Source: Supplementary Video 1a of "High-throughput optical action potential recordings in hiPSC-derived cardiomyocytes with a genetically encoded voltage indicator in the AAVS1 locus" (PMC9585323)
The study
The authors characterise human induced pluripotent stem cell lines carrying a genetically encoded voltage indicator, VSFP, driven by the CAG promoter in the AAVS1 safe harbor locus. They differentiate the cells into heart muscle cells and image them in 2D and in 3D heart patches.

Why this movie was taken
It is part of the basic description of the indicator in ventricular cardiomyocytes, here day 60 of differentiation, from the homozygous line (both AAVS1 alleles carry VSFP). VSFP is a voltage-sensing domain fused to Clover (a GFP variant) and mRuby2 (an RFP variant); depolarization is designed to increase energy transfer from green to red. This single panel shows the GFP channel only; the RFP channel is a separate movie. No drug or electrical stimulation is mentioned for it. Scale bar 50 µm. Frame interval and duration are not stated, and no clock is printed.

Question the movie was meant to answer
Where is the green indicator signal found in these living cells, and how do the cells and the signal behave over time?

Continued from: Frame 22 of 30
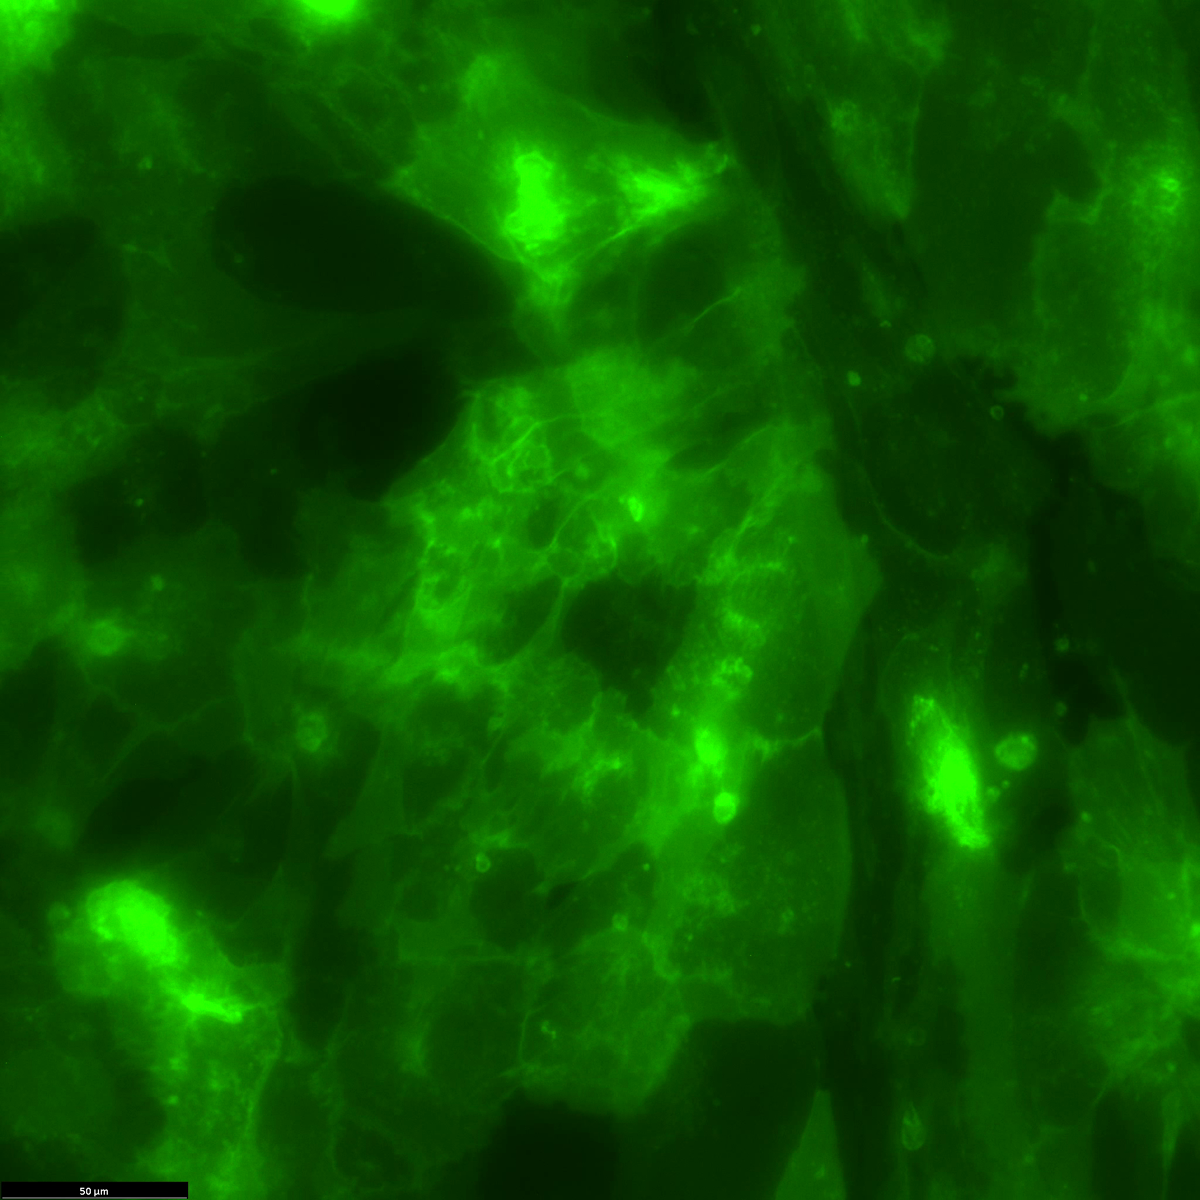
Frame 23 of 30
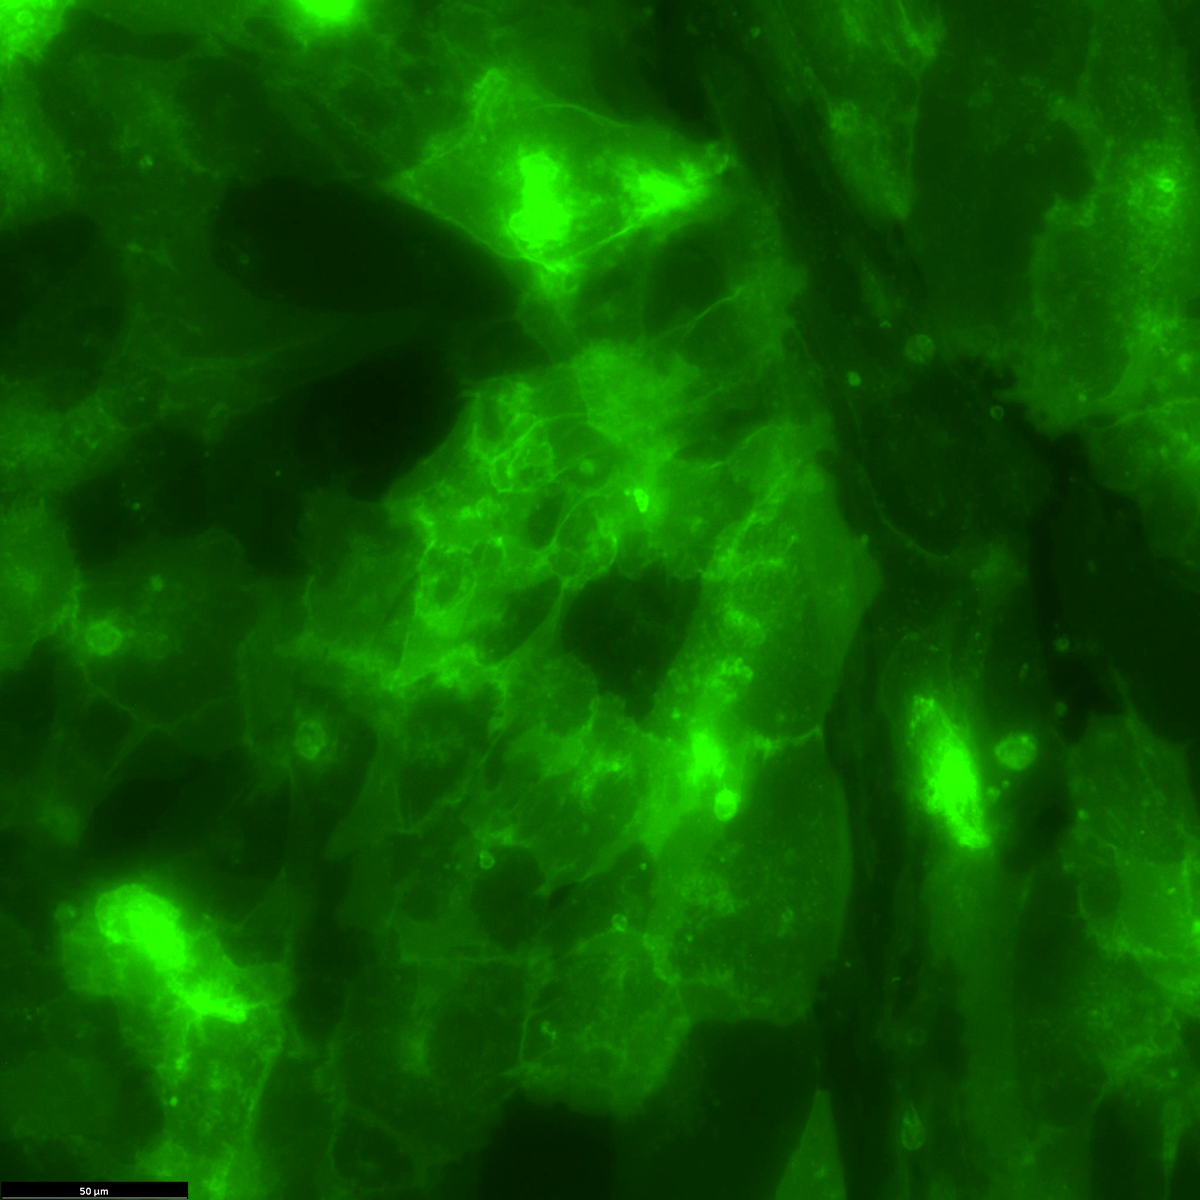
The sheet relaxes after the latest contraction, and within one frame interval its cells spring back along the paths they were pulled. The central spot moves about 2.5 µm away from the left-hand cells, the inner left-hand ring drops by nearly 2 µm, and the lower-left cell returns about 3 µm toward the centre. Recoil fades across the cluster: a bright round structure on its side facing the strip shifts less than 1 µm, and the elongated cell beyond stays fixed. Strain is therefore absorbed gradually, probably because cells near the strip are stiffer, better attached or contract less.

VSFP again sharply marks the upper cell's border, the outermost ring and the far-left cell's edge. Clover regains about 2% over the field and about 5% in the upper cell. Completed repolarization fits the field-wide gain, while returning focus probably adds much of the rest in the upper cell. Membranes beyond the strip sharpen and brighten in step with the beat, so those cells probably contract with it.

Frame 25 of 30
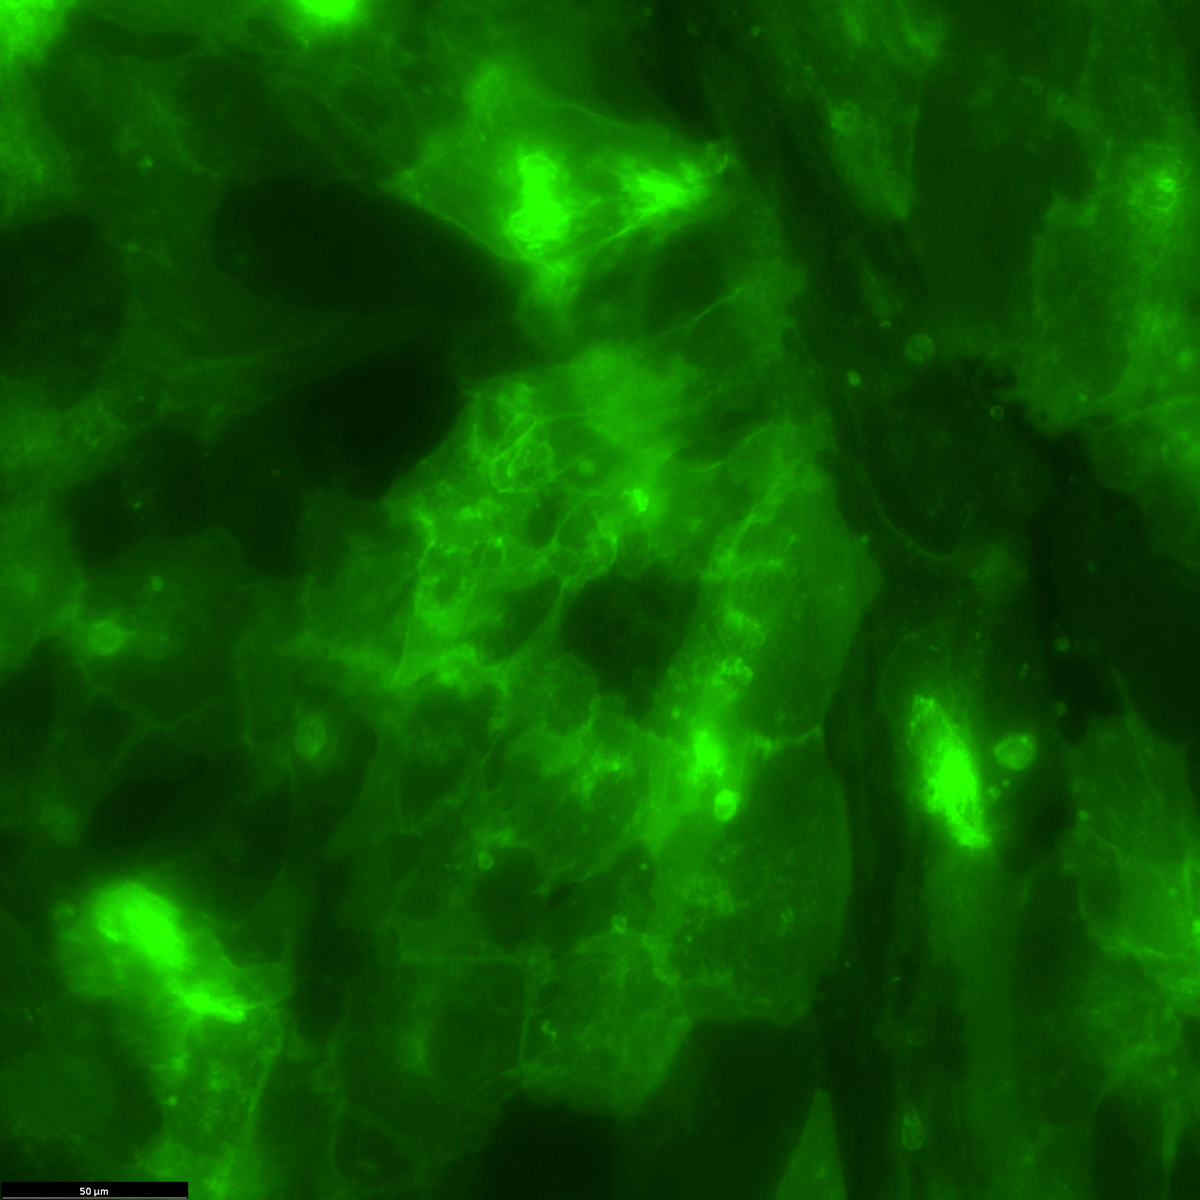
The sheet rests, with a last micrometre of recoil left in the lower-left cell, and is then caught at what is most likely the very start of a beat. The central spot smears but shifts by less than 0.5 µm, the inner left-hand ring hardly moves, and the lower-left cell stays within about 1 µm of rest. The smear suggests cells moving during the exposure as shortening sets in.

Clover already dims over most of the field: about 2–2.5% on average, 3–4% in the upper cell and in cells beyond the strip, 2.5% in the central cluster and about 1% in the anchored elongated cell. With so little displacement this is unlikely to be mainly motion or focus, and it differs from a lamp change because neighbouring regions dim by different amounts. Depolarization before full shortening is the most likely cause. It also makes late relaxation unlikely, since cells then should have repolarized. The upper border and outermost ring do soften, so some depth shift is present. In the still elongated cell, scattered light from excited neighbours could produce part of the dip.

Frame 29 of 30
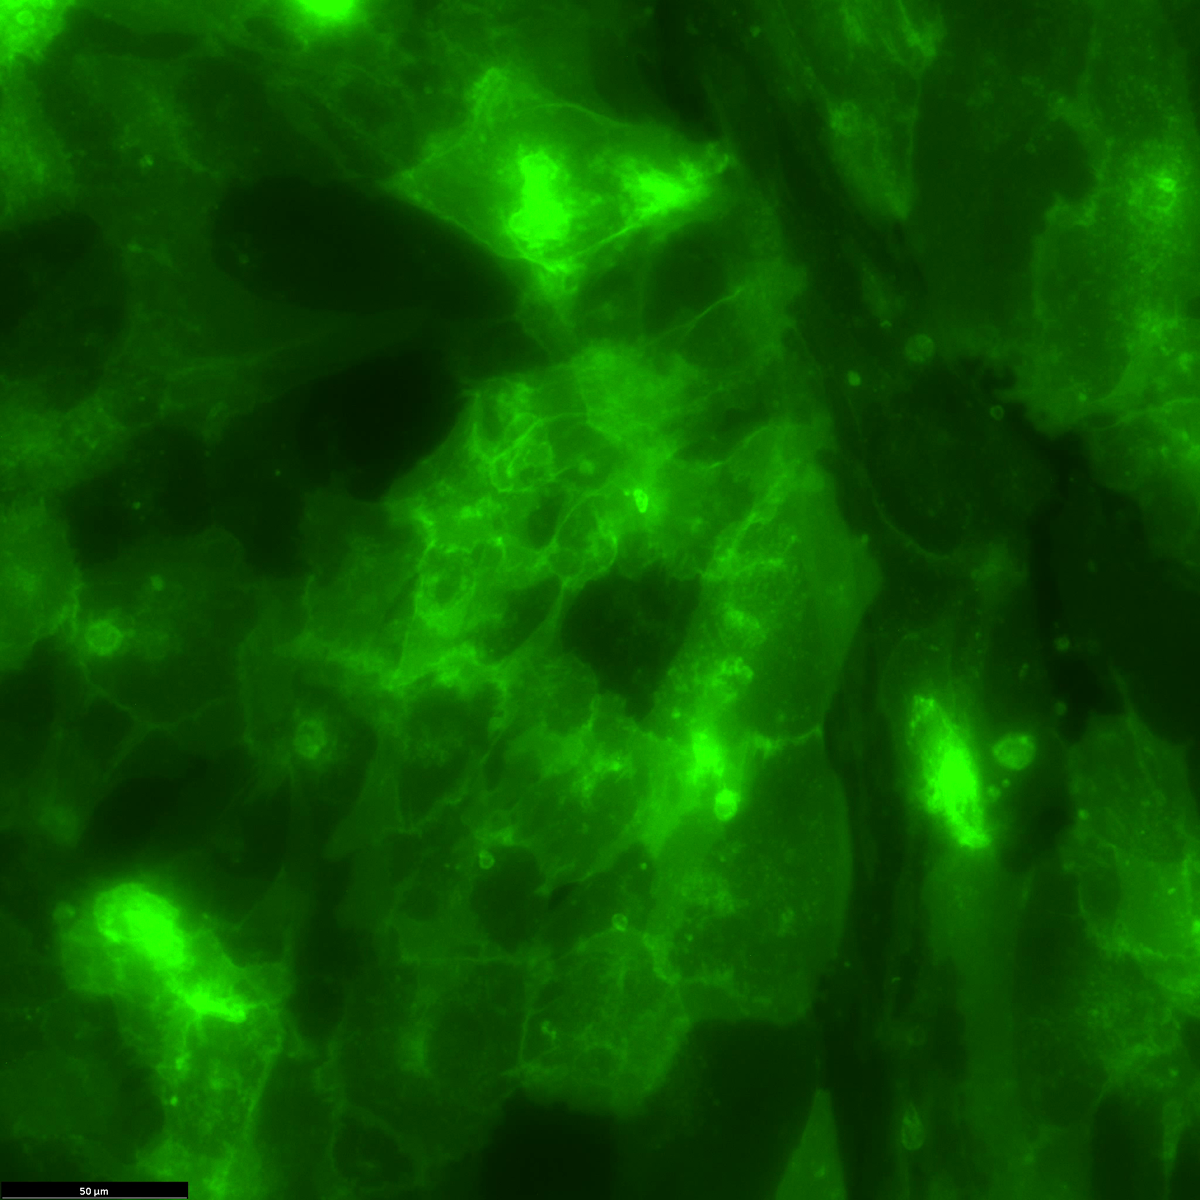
The sheet rests, beats once more and is relaxed again by this frame. In that beat the central spot is pulled about 2 µm toward the left-hand cells, the inner left-hand ring rises by nearly 2 µm and the lower-left cell is drawn roughly 3 µm outward. All recoil within one frame interval and hold position for two frames, while the elongated cell beside the dark strip stays fixed. The beat comes two frames after the dim, barely moved frame of the last note. That frame was back at rest before this beat, so the two are probably separate beats, or the sampling skipped more.

Clover falls by less than 2% over the field at this full displacement, less than in the barely displaced frame before it. Dimming therefore does not scale with movement, which favours voltage over depth shift as its main source. Cells near peak shortening have probably begun to repolarize. The upper cell still dips by nearly 5%, partly through lost focus and changed thickness. Resting brightness creeps down by about 0.5% per frame, so slow bleaching accompanies the beats. VSFP's distribution on borders and internal membranes is unchanged.

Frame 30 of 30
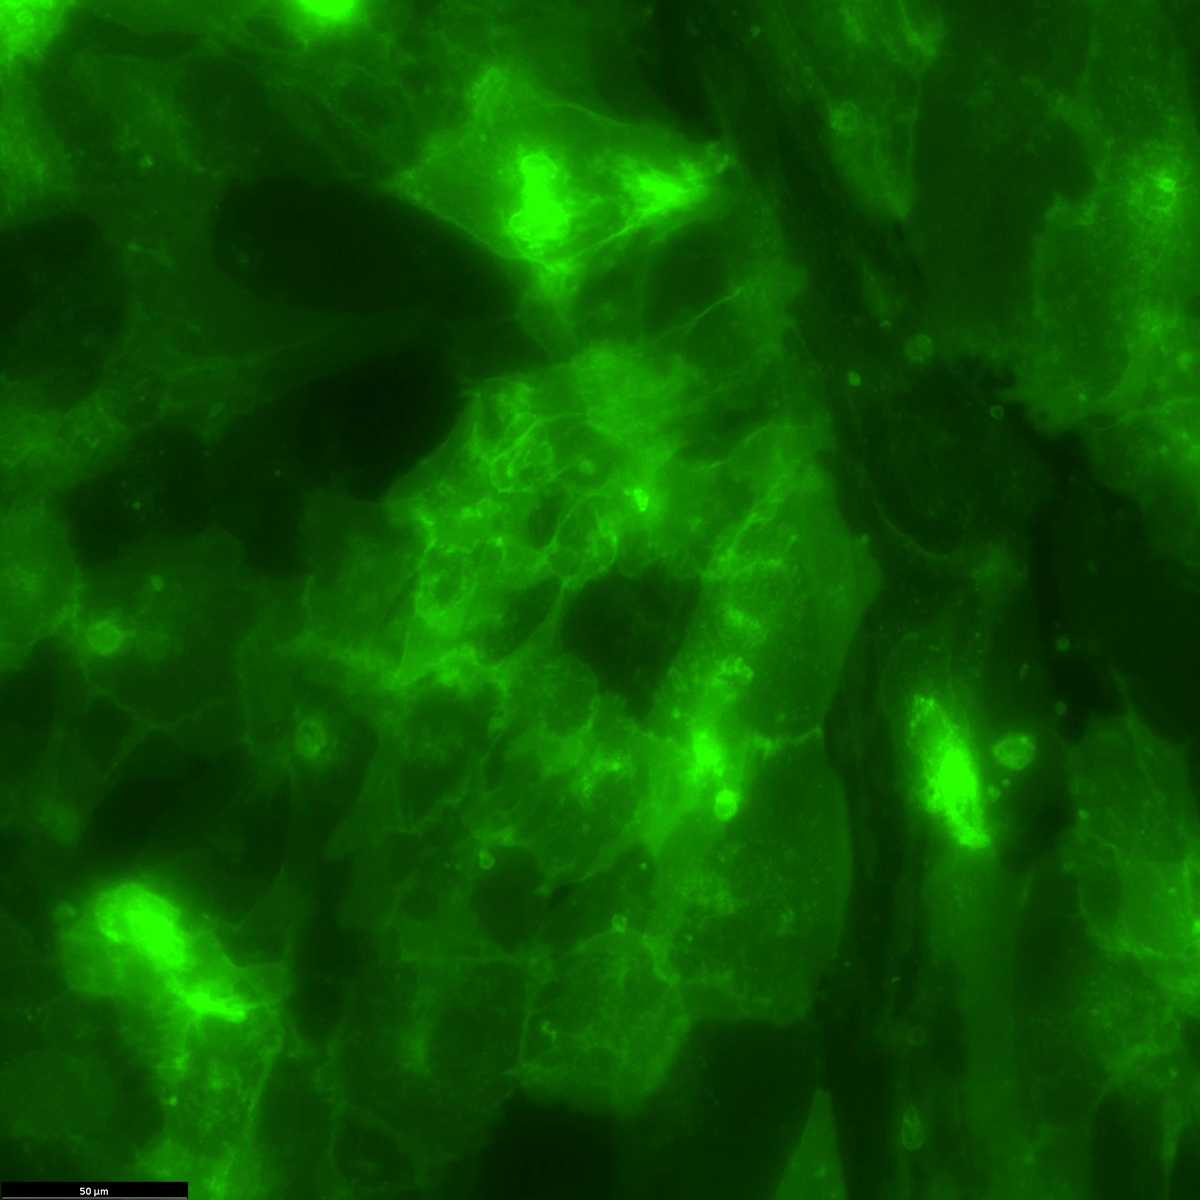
The sheet is probably entering its next contraction as the movie ends. The central spot has hardly moved, and the inner left-hand ring and lower-left cell are within about 0.5 µm of their last positions, but the outermost ring and a far-left border soften. This resembles a weaker version of the two earlier frames that dimmed before moving, and so may be the very first part of a beat.

Clover dims slightly, by about 1% over the field relative to the last rest and by 1.5–2% in the upper cell, and also in the central cluster and beyond the strip. Because electrical excitation leads shortening, this could be the beginning of the voltage signal. It is a weaker candidate than the earlier frames, where the fall was two to three times larger with similarly little movement, and part of it is ordinary fading. The softened ring also suggests some motion or depth shift. The elongated cell beside the dark strip stays anchored. VSFP keeps the same pattern on borders and internal membranes, so the beats move the labelled membranes without visibly redistributing the protein.

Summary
These cardiomyocytes contract repeatedly without any reported stimulation, so spontaneous pacemaking is the most likely driver. In cardiomyocytes generally, depolarization admits calcium, sarcoplasmic reticulum calcium release activates the myofilaments, and calcium removal permits relaxation. VSFP should report the electrical step by passing energy from Clover to mRuby2, dimming Clover.

The movie has no time scale, so times are frame numbers. Tissue was clearly displaced at frames 4, 9, 12, 14, 15, 19, 22 and 27, and hardly moved but dimmed at 7 and 25, with a faint onset at 30. These events lie one to four frames apart, too sparse to establish rate or rhythm.

Cells moved up to about 2–3.5 µm along repeated paths and usually recoiled within one frame interval, as at 16, 20 and 23. The lower-left cell was drawn outward while the central cluster was pulled toward its left-hand neighbours. The elongated cell beside the dark strip stayed fixed.

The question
Location is fairly clear: Clover marks cell borders, broad cell faces and granular or ring-like structures, best seen in relaxed frames 16 and 23. Without a membrane or organelle marker, surface and internal pools cannot be fully separated. Mechanically, the cells beat repeatedly while VSFP keeps its distribution.

A voltage signal is likely, though not proven. Clover dims over most of the field by about 2% at frames 7 and 25, when cells have hardly moved, and by 4% at 12 and 19, during partial displacement. It dims by 1.5–3% at the largest displacements (4, 15, 22, 27), and is nearly recovered at 9 and 14 although cells are still displaced. Ordered by excitation–contraction coupling, these become depolarization, shortening, repolarization and recoil. That order is inferred, because each frame comes from an unknown moment of a beat.

The mRuby2 movie of the same cells helps as a motion control. In its displaced frames the upper cell changes by 1–3%, but the field average stays within about 0.3%, so focus and movement explain part of single-cell dips and not the field-wide ones. It also shows no clear mRuby2 rise, and it was not recorded frame for frame with Clover. mRuby2 may have been excited directly, which would hide energy transfer. Resting Clover also fades by about 11% over the movie, probably by bleaching.

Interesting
The elongated cell beside the strip stays fixed while its neighbours beat, and strain fades toward it (frames 22–23). Yet its Clover dims by 1–2% with the field at 7, 12, 19 and 25. It could be a firmly attached, electrically coupled cell, or a non-muscle cell lit partly by scattered light from neighbours. I am confident of the immobility but not its cause. Confocal voltage imaging followed by troponin and connexin-43 staining would help distinguish these.

Clover brightness varies widely although the line is homozygous. Patchy CAG silencing, different cell types or cell thickness could explain this. Another CAG-driven sensor placed in AAVS1 was silenced in many cells during cardiomyocyte differentiation [PMC7401084], which makes silencing plausible. The variation is clear, but unequal expression is only moderately likely. Confocal stacks with a volume dye, plus transcript measurements in sorted bright and dim cells, would test it.

Ring-like labelled structures persist through the movie. They could be internal membranes holding VSFP, or rounded cells or blebs lying above the sheet. My confidence in either is low. Confocal imaging with Golgi, lysosome and surface-membrane markers would place them, and cycloheximide would show whether any internal pool clears once synthesis stops.

